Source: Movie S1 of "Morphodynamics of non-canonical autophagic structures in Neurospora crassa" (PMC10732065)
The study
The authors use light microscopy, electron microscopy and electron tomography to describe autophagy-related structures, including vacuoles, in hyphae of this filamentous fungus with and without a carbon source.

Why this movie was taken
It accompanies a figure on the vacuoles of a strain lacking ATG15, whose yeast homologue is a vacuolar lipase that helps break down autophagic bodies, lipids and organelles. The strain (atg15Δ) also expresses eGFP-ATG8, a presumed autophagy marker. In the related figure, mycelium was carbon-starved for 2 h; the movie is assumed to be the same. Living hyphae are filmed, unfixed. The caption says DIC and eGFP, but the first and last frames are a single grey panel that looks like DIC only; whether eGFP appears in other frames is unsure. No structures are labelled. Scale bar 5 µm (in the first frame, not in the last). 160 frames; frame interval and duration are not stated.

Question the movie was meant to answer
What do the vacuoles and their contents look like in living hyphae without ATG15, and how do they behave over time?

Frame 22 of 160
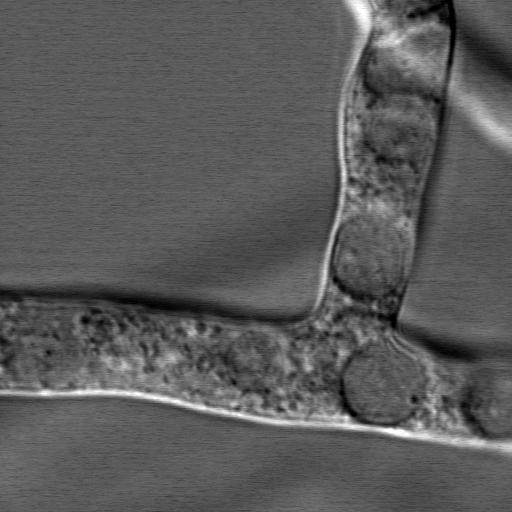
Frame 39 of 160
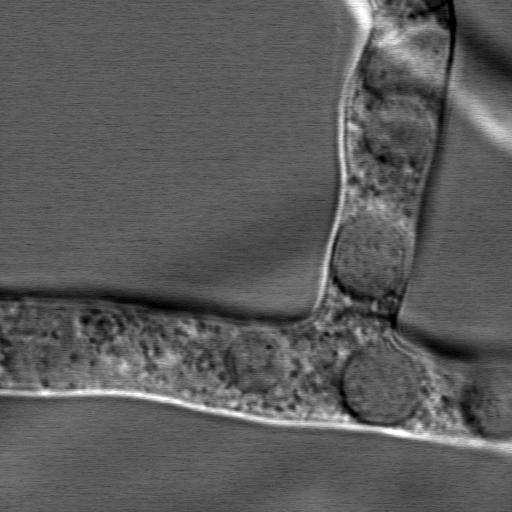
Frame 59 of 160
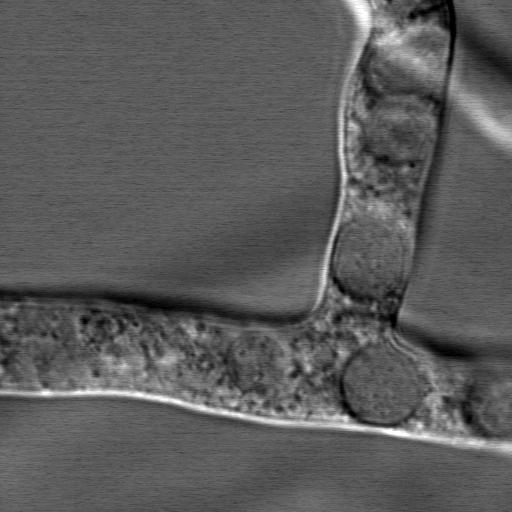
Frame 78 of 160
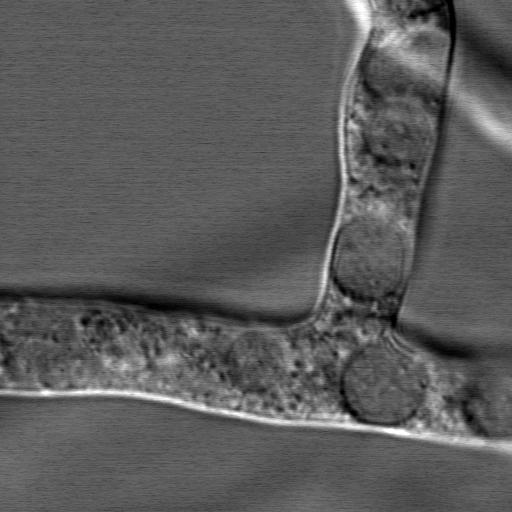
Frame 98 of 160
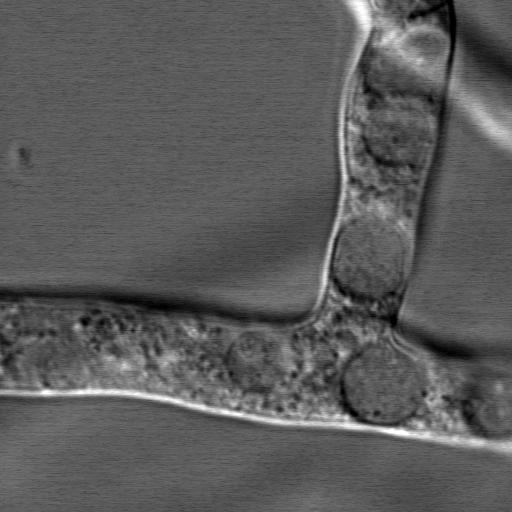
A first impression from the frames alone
A dark body stays at one sector of the vacuole boundary while other particles roam. The sampled frames show a dark body just inside the rim at frames 19-23, farther inside at 28 and 32, back at the rim at 37-39, inside the upper part of that side at 41, and on the boundary at 46-64. Dark spots recur at this sector at about 98 and 110-117. Most luminal particles lose their positions within one frame, so this one is unusually slow and keeps returning to one sector. It may be held loosely by the membrane, as in a microautophagic intermediate, a docked lipid droplet or a contact site. It could also be a cytoplasmic granule sliding over the curved surface. The earlier notes found no extra eGFP-ATG8 at its positions, which makes an ordinary autophagic body less likely. Whether the late spots are the same object is a guess.

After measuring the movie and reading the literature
One slow particle drifts inside a fungal vacuole
In one vacuole of a fungal cell lacking a vacuolar lipase, one dark particle can be followed for about 12 seconds and its stay on one side is what slow free drifting would give, while later dark spots at that edge cannot be shown to be the same particle.

What cannot be tested comes first. There is one body in one vacuole, one focal plane and no membrane or lipid marker, so attachment and identity stay open. Slowness cannot be compared at equal contrast, since only 4 of 83 other detections are as strong.

Without ATG15, Neurospora vacuoles fill with jiggling, undigested particles. The first reader proposed that one dark body is held at one rim sector from frame 18 to 117. Only the first part stands.

A conspicuous body is detected in 18 of 20 frames from 18 to 37. Its linked runs of 6 and 12 frames exceed every one of 60 shuffles (maximum 4). Fig 6d matches Movie S2 frames 83 and 91, printed 5 s apart, so the track lasts about 12 s. It persists to the next frame in 17 of 18 cases, other luminal detections in 26 of 83. It was chosen for being trackable, so this exaggerates the contrast.

It is not stationary. It sweeps 65 degrees, goes 1.26 um inside the rim and returns, with D near 0.05 um2/s. Free diffusion at that rate stays on that side in 74-90% of simulations. Its displacement curve fits free diffusion (P 0.53) and disfavours a tight 0.4 um tether (P 0.03), but tethers of 0.7 um or looser also fit. One-sided residence is thus no evidence of attachment, and attachment is not excluded.

The later sightings are different. Spots occur at this rim before the body, alongside it in at least 5 frames, and in all eight 20-frame blocks, spreading outward into granular cytoplasm. They cannot all be this body. Against me, they are more numerous after frame 41, and other rim sectors show almost none. Unequal DIC shading prevents a fair sector test, so an occasional return of the body remains possible.

The body lacks extra eGFP-ATG8 (z=0.28), but 81 other dark particles also do, while GFP peaks have faint DIC partners. GFP absence does not single it out.

The source paper already reports intravacuolar fragments in Brownian motion, 'sometimes tethered as if on membrane strings', of very different size. Figs 5, 6 and 7 were viewed; only Fig 6 shows this experiment. Left as new is one measured track.

Verdict: one slow, probably luminal particle, confirmed; a persistent rim-bound body, not supported; cause of slowness unknown.

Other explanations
1. Loose tether, or sliding along the inner membrane (about 18%). For: slowness; loose-tether simulations fit (P 0.21-0.42); paper mentions particles 'sometimes tethered'. Against: no plateau, 65-degree sweep, 1.26 um inward excursion, no strand seen. A tight tether of about 0.4 um is disfavoured (P 0.03).
2. Cytoplasmic granule above or below the vacuole (about 5%). For: one focal plane. Against: full contrast at R 23-30 of 42 px, where the surface would be about 2 um off mid-plane (inference).
3. Lipid droplet or microautophagic intermediate: identity untested. No extra eGFP (mean z=0.28, max z=-0.56, n=18), but 81 other dark particles also lack it (z about -1.9), and only 0.2% of 433 GFP peaks coincide with a strong dark spot. GFP peaks do have a weak DIC counterpart (-1.10 v -0.06+-0.18). So GFP absence does not single this body out.
4. One docked body from 18 to 117: not supported, as separate spots coexist with it in 5 frames; intermittent return after 37 is not excluded.
5. Chance linking or noise: rejected (0 of 60 shuffles reached 6 frames).

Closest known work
Nearest, opened: PMC10732065, the source itself: same movie, Brownian and sometimes tethered fragments; what is left as new is only one quantified 12 s track of one unusually slow particle. Others opened in passages: PMC10453639 (yeast Atg15 lyses autophagic bodies; no tracking in passages read); PMC11335778 (atg15-deficient Aspergillus oryzae accumulate autophagic bodies; no kinetics in passages read); PMC5462540 (yeast lipid droplets engulfed by raft-like vacuole domains; stained cargo, other organism). PMC9700044: opened by keyword only, no hit for motion; abstract reports yeast atg15-deficient autophagic bodies. PMC4411111: abstract only; plant tonoplast bulbs, a resemblance.

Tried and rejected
Circle fit to the darkest rim was off-centre; replaced by an outline read from the median image (centre 53,54; R 42 px). Angular histogram not used for or against docking because DIC sensitivity differs by sector. A GFP patch average returned -inf, discarded and replaced by a check. GFP deficit at other dark blobs in a check weakened to z about -1.9. Track extension past 37 rejected: linker jumped to rim spots. Upper-vacuole runs were shading. First persistence figures (88% v 32%) replaced by counts from a check. Contrast-matched control failed for lack of particles (4).

